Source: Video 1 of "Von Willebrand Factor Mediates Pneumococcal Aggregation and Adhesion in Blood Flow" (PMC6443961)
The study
The authors test whether and how the bacterium Streptococcus pneumoniae interacts with von Willebrand factor, a blood clotting glycoprotein, using binding assays, cultured human endothelial cells under flow, and infected zebrafish larvae.

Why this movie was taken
It belongs to a set of three recordings of one region of a zebrafish larva (larva no. 3). The larvae are from a transgenic line with a membrane-targeted red fluorescent protein (mCherry) in endothelial cells (TgCflk1:mcherryCAAX), and RFP-expressing serotype 35A pneumococci were injected into the heart chamber. Video 2 shows the endothelium channel and Video 3 the merged channels. This file is a single greyscale panel that looks like the transmitted-light channel; that is inferred from the frames, and no fluorescence colour is visible. Taken on a confocal microscope with a 20x objective at a stated 4 frames per min; 12 frames, no printed clock. The scale bar has no printed length. The exact body region is not stated in the available text.

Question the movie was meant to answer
What, if anything, moves or changes in this region of the living larva during the recording, and where?

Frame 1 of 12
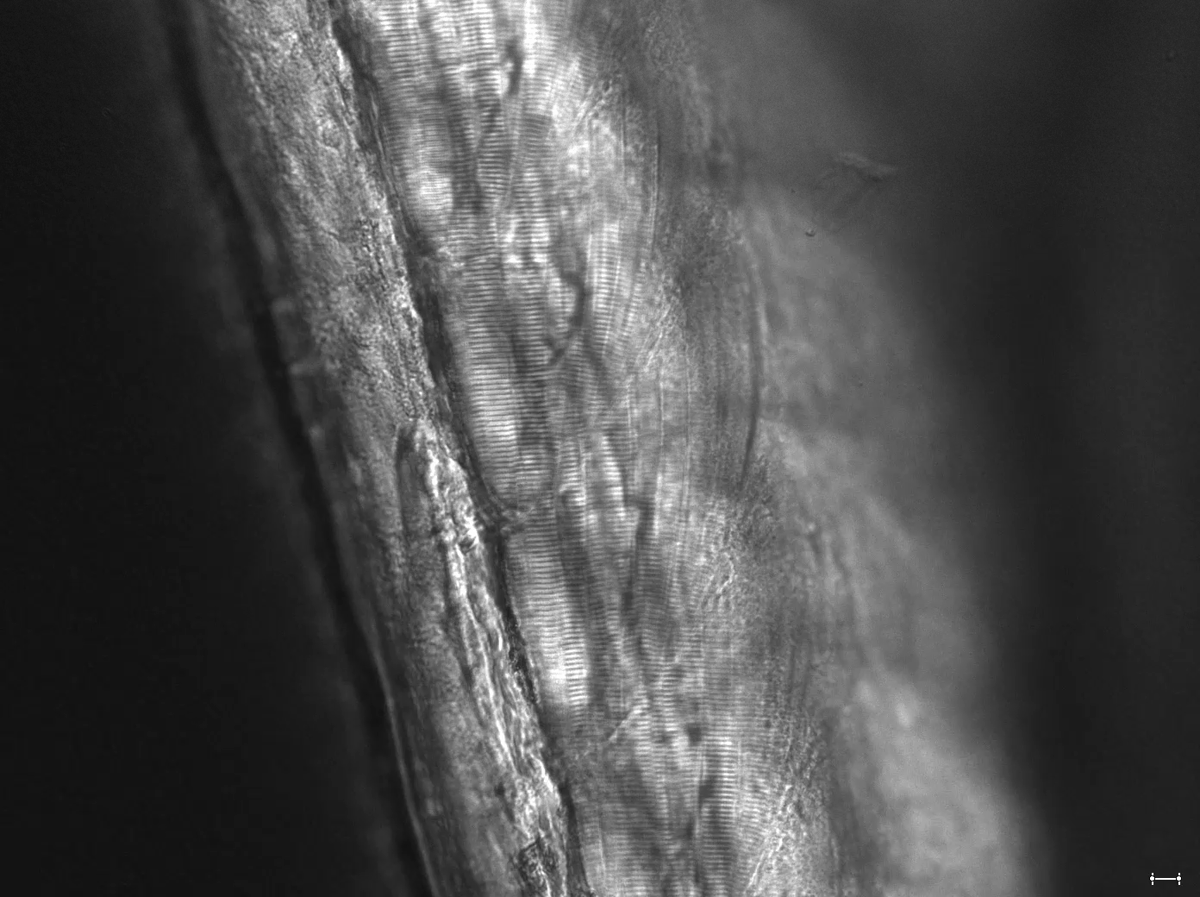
This is part of the body of a living zebrafish larva, probably trunk or tail, where axial skeletal muscle lies close to the vessels that carry blood from the heart and back. The muscle fibres run along the body, and their regular cross-bands are sarcomeres, the repeating actin-myosin units whose shortening bends the larva when it swims. Beside the muscle, across a sharp tissue boundary, runs a granular strip containing an irregular, strongly refractile cord. The endothelial recording of this same field places a narrow vessel, roughly 10 µm wide, along the muscle side of that cord, with branches leaving it at segment boundaries. That layout fits intersegmental vessels joining a longitudinal vessel, perhaps the dorsal anastomotic one, and argues against gut or yolk.

Pneumococci injected into the heart chamber can be carried by the circulation to such vessels. Endothelial cells store von Willebrand factor and can release it, and in other systems flow stretches it into strings that capture platelets. The study asks whether pneumococci also bind it. Neither the bacteria nor the labelled endothelium can be distinguished in this channel.

The fibres look structurally intact, with crisp, evenly spaced striations. One frame cannot show whether blood is flowing. At about 15 s between frames, circulating cells would probably appear as changing texture rather than trackable paths.

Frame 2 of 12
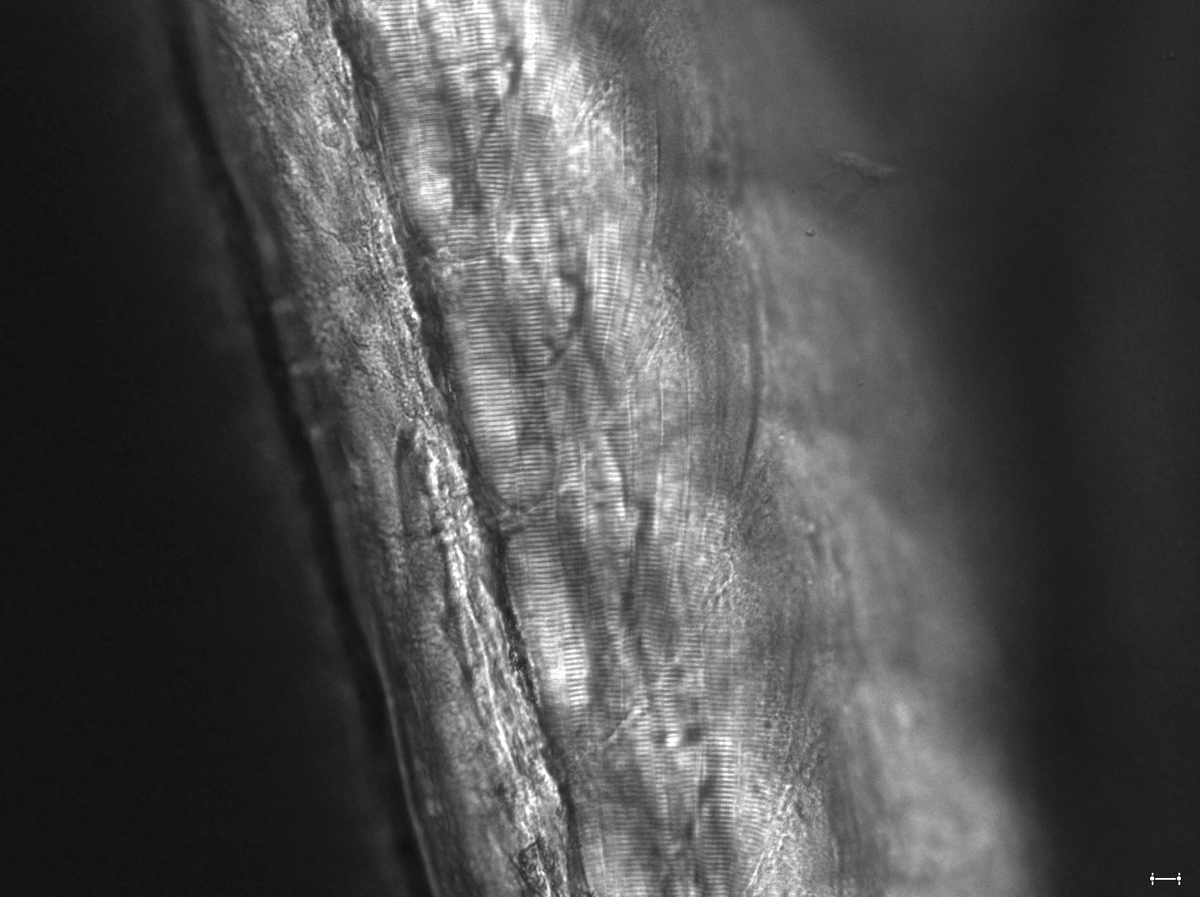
Blood is probably already moving through this region while the axial muscle stays at rest. Within 15 s the texture is largely replaced along the muscle-side edge of the refractile cord and along two narrow paths that branch from it at the middle segment boundaries, including the paired refractile bodies between fibres. The sarcomere bands beside them are almost unchanged, with the same spacing. A change of depth should alter neighbouring tissue too, whereas these changes keep to the vessel and branches shown by the endothelial recording of the same field. Blood cells replacing one another is therefore the better explanation, although no cell or direction can be followed. A slight refocus may still explain why the thin curved boundary at the end of one muscle segment is easier to see.

The muscle shows no sign of a swimming contraction. Larvae are commonly anaesthetised for this kind of imaging with tricaine, which silences neural sodium channels while leaving muscle able to contract (PMC4121177) and, at usual doses, the heart beating. That probably explains the stillness, although the background does not say so.

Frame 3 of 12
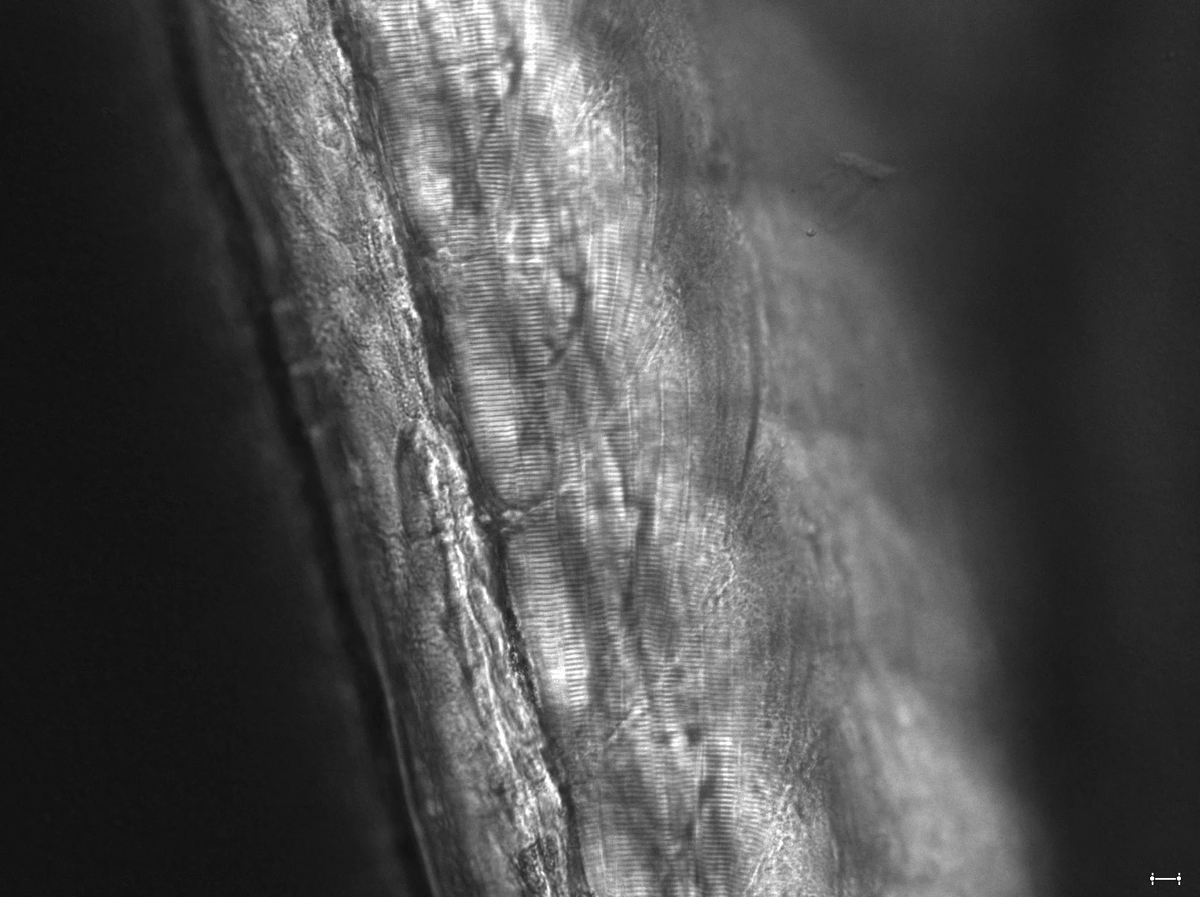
Blood cells probably continue to pass along the vessel at the muscle edge and through its two middle segmental branches. The texture there is replaced again, and bright bodies newly flank the point where one branch joins the strip. The muscle beside them remains relaxed and intact, with unchanged sarcomere banding. The curved boundary between two striated blocks remains clear and is probably part of a myoseptum, the collagen-rich sheet where fibres of neighbouring segments anchor and pass on their pull; the branch runs next to it. It has not formed in 15 s. Its small change in contrast could come from a slight refocus or from cells passing beside it.

At the segment boundary farthest from the lower one, a faint bright spot lies at the elbow of another probable branch, almost where it was 15 s ago. It may be a cell that is hardly moving, in contrast to the rapid turnover in the middle branches. Flow direction and bacterial attachment cannot be judged here.

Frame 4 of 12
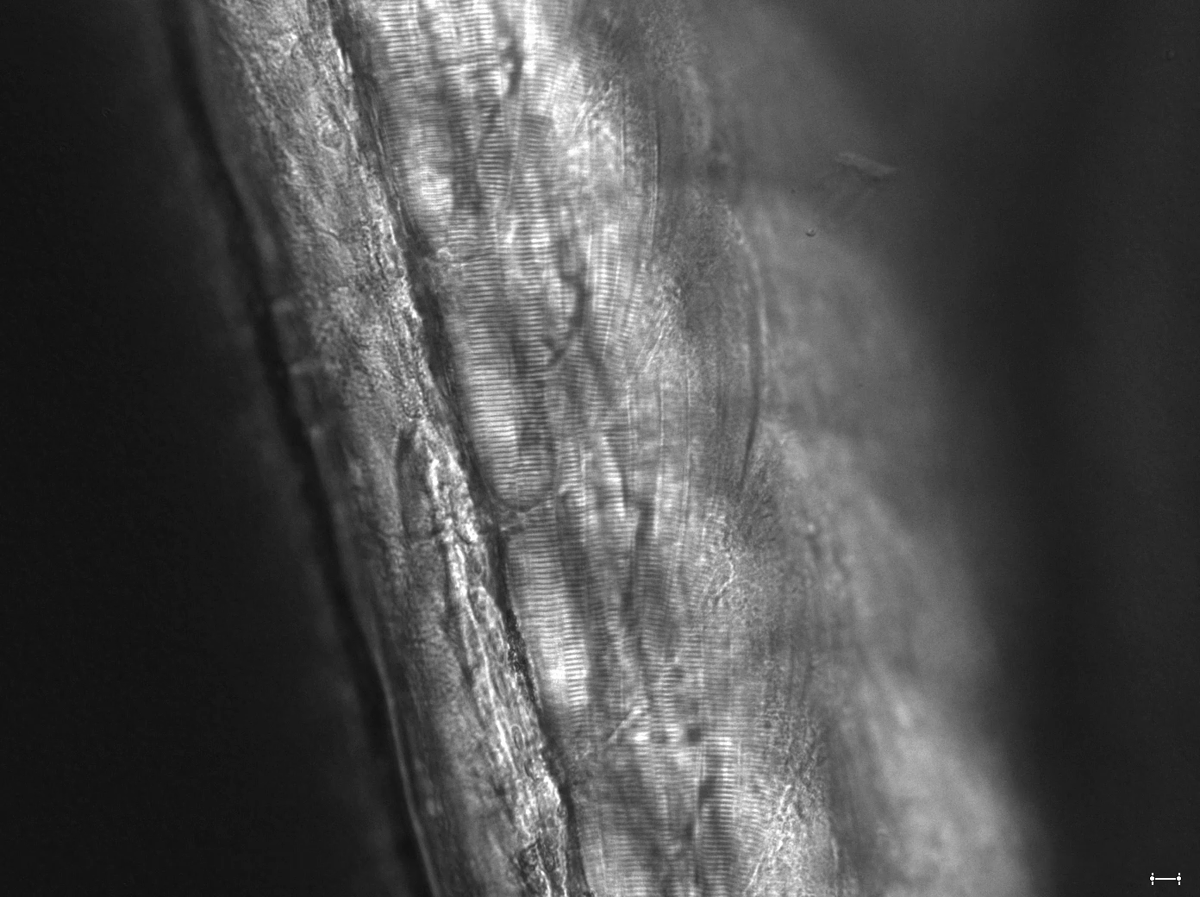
Blood cells are very probably moving through the small vessels between muscle segments, while the muscle itself stays at rest with sarcomere banding in the same place. The bright bodies where the myoseptum meets the granular strip are gone, and the texture of both middle branches is replaced again within 15 s. Along the muscle-side edge of the cord, oval outlines change in every frame. They are probably nucleated red cells, which are oval in zebrafish, inside the longitudinal vessel that the endothelial recording places there.

The cluster at the lower segment boundary behaves differently. Its larger dark body does not move, its bright neighbour dims, and a second bright body appears about 13 µm away along the branch, so at least one cell may have shifted there. In the farthest branch the faint body at the elbow has moved by less than 1 µm. Blood traffic therefore looks uneven between neighbouring segments. Flow direction and bacterial attachment remain unknown.

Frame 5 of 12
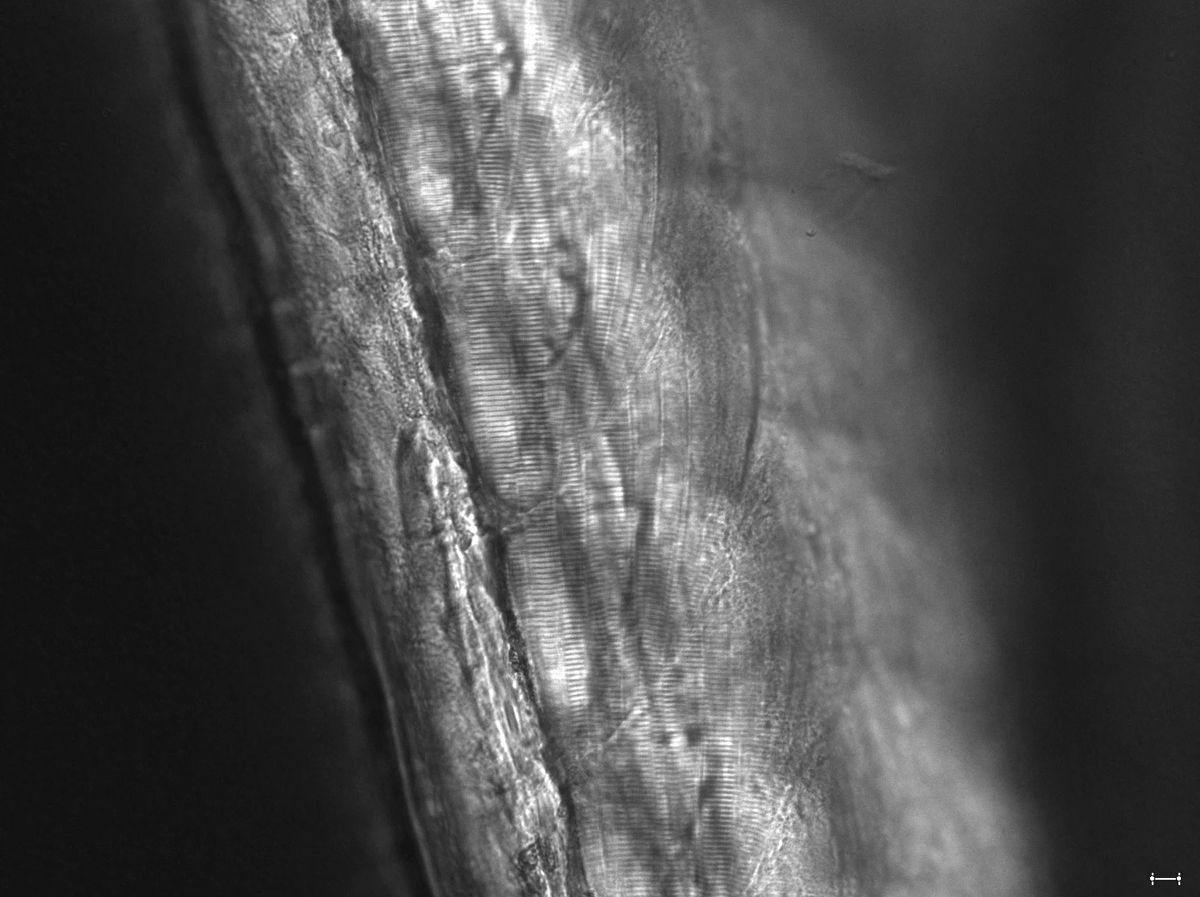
Small bodies keep being replaced along narrow paths between the muscle fibres, as expected if blood cells are passing through the two middle segmental vessels. Refractile bodies show up where these vessels cross the tops of the dark, curving channels, but the channels themselves do not change and carry little endothelial label, so they are probably clefts between fibres rather than vessels. The fibres and the fine ridged texture nearby, probably skin surface, stay about equally sharp, so a focus shift does not explain these local changes.

At the farthest segment boundary a compact bright body becomes distinct just below the elbow of that branch. It continues the faint spot seen before and has moved about 2 µm toward the longitudinal vessel in 15 s. In a freely perfused capillary a red cell would be gone well within that time, so flow in this branch is nearly stalled. At the lower boundary, the second bright body has gone and a bright body again lies between two dark ones; the larger dark body holds its place and may be a fixed structure or a held cell. Transmitted light cannot tell whether bacteria are involved.

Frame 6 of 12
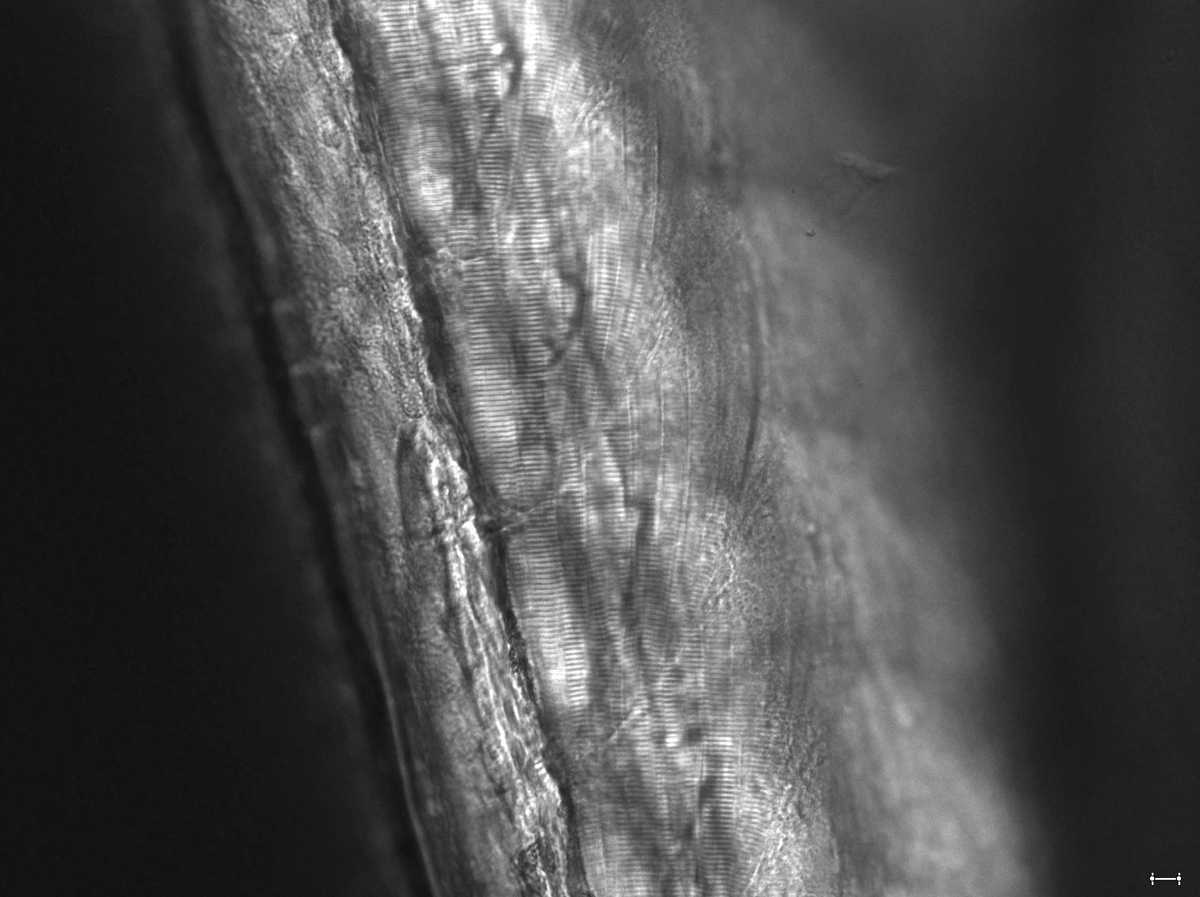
Blood cells are held or rocking in place at the lower segment boundary while those in the neighbouring vessels turn over. The bright body still sits beside the larger dark one, displaced by about 2 µm, and the small dark neighbour has faded. Freely circulating red cells would have been replaced, so these are more likely a fixed structure with one or more cells held against it. Transmitted light cannot tell lodged blood cells from pigment cells or something else.

Where the myoseptum meets the granular strip, the rounded body is no longer visible and a thin strand shows across the junction, within the branch where the texture has been replaced in every interval so far. A blood cell leaving that vessel is the most likely cause.

In the farthest branch the bright body has crept about another 1 µm toward the longitudinal vessel, so it can be followed from frame to frame, far below ordinary capillary speed. The muscle remains relaxed, with sarcomere bands in register and no visible damage. Bacterial attachment remains unresolved.

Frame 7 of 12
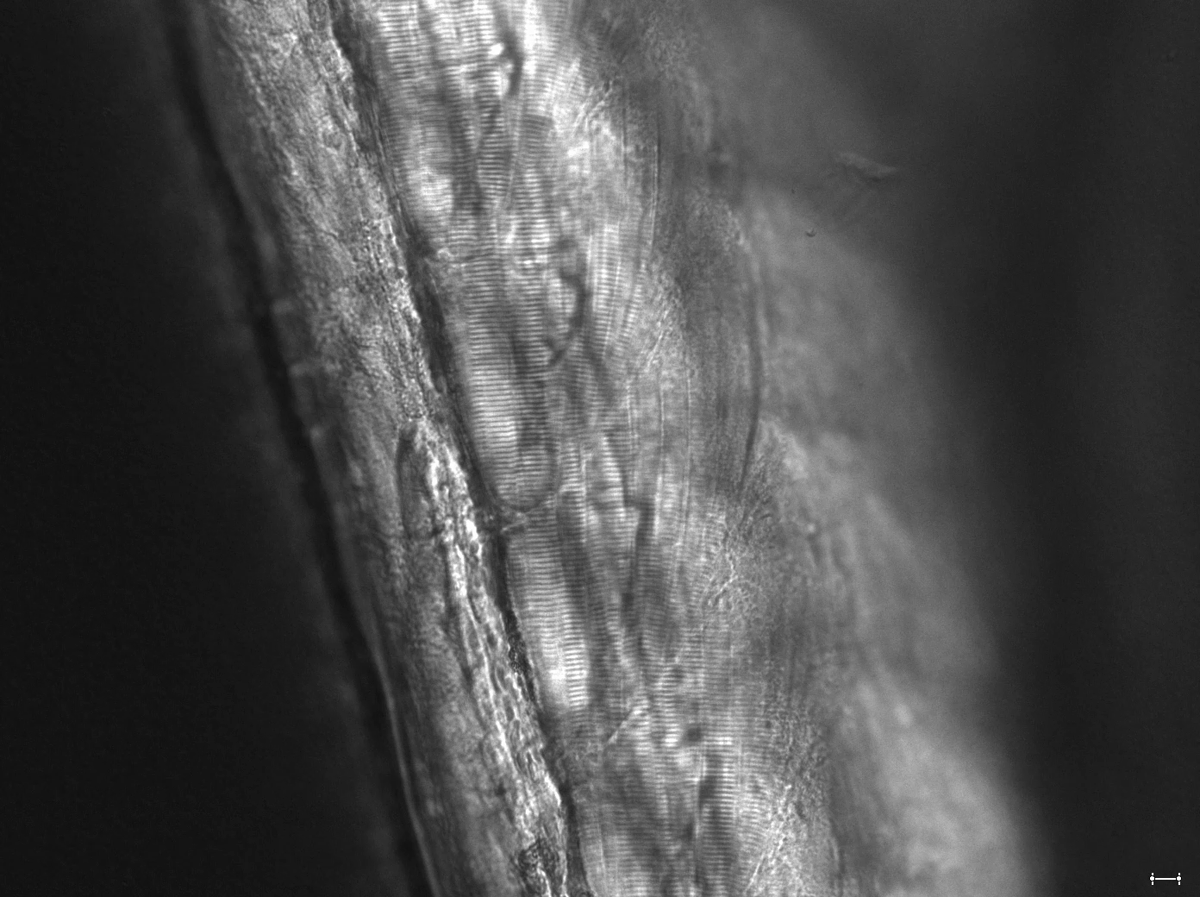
The cluster at the lower segment boundary is almost unchanged over this interval, its bright body still beside the dark one, while the two middle segmental vessels replace their contents again. This supports the idea of fixed structures or held cells at that boundary rather than freely circulating blood cells.

Where the myoseptum meets the granular strip, the thin strand has largely faded and only a short bright piece remains on the muscle side. This junction lies on a perfused branch and its fine detail changes repeatedly, as expected from blood cells passing between frames. The skin's fine ridges, probably microridges, the actin-supported folds on zebrafish surface epidermal cells, reach no farther over the flank than before, so there is no sign that a large depth change produced it.

In the farthest branch the bright body lengthens and advances by another 1 µm or so, perhaps a cell being squeezed along a narrow vessel or several cells packing together. The muscle stays relaxed, with sarcomeres aligned. Flow direction in the perfused vessels and bacterial attachment remain unresolved.

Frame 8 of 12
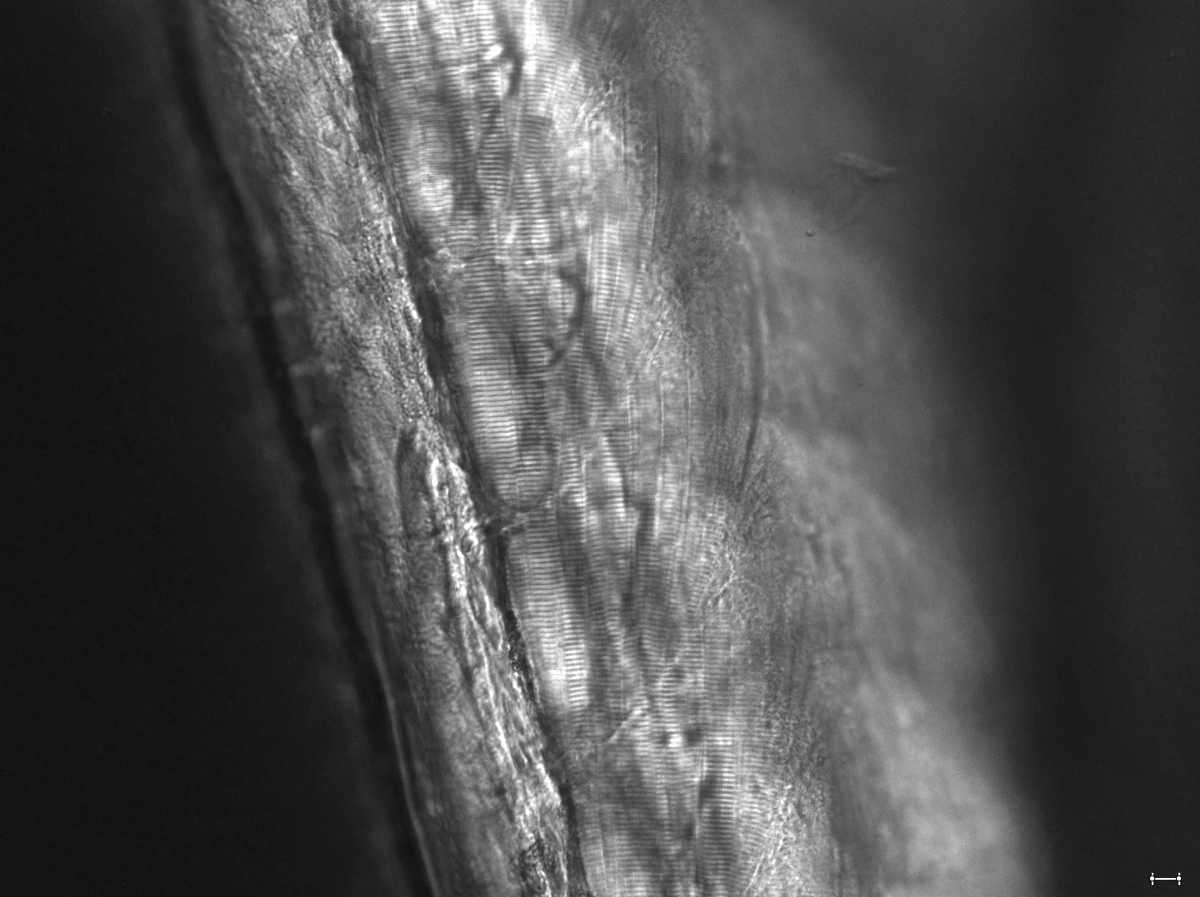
A bright body at the lower segment boundary appears to rock in place instead of flowing on. It shifts back by about 2 µm along the branch and the small dark neighbour is distinct again on its other side, while the larger dark body does not move. A cell held in a vessel and pushed to and fro by the pulse could do this; a change of contrast with depth is less likely because the adjoining sarcomeres are unchanged.

Where the myoseptum meets the granular strip, fine dark and bright lines again cross the gap, and a small rounded outline shows beside the adjoining cord. The texture differs along the muscle-side edge of the cord but little in its middle, as expected from blood cells in the longitudinal vessel beside a static cord.

In the farthest branch the bright body is now an elongated streak, about 8 µm long, and its leading end has advanced again toward the longitudinal vessel. The muscle stays relaxed, with fibres and sarcomere bands in register. No direction can be read in the faster vessels, and bacterial attachment cannot be judged.

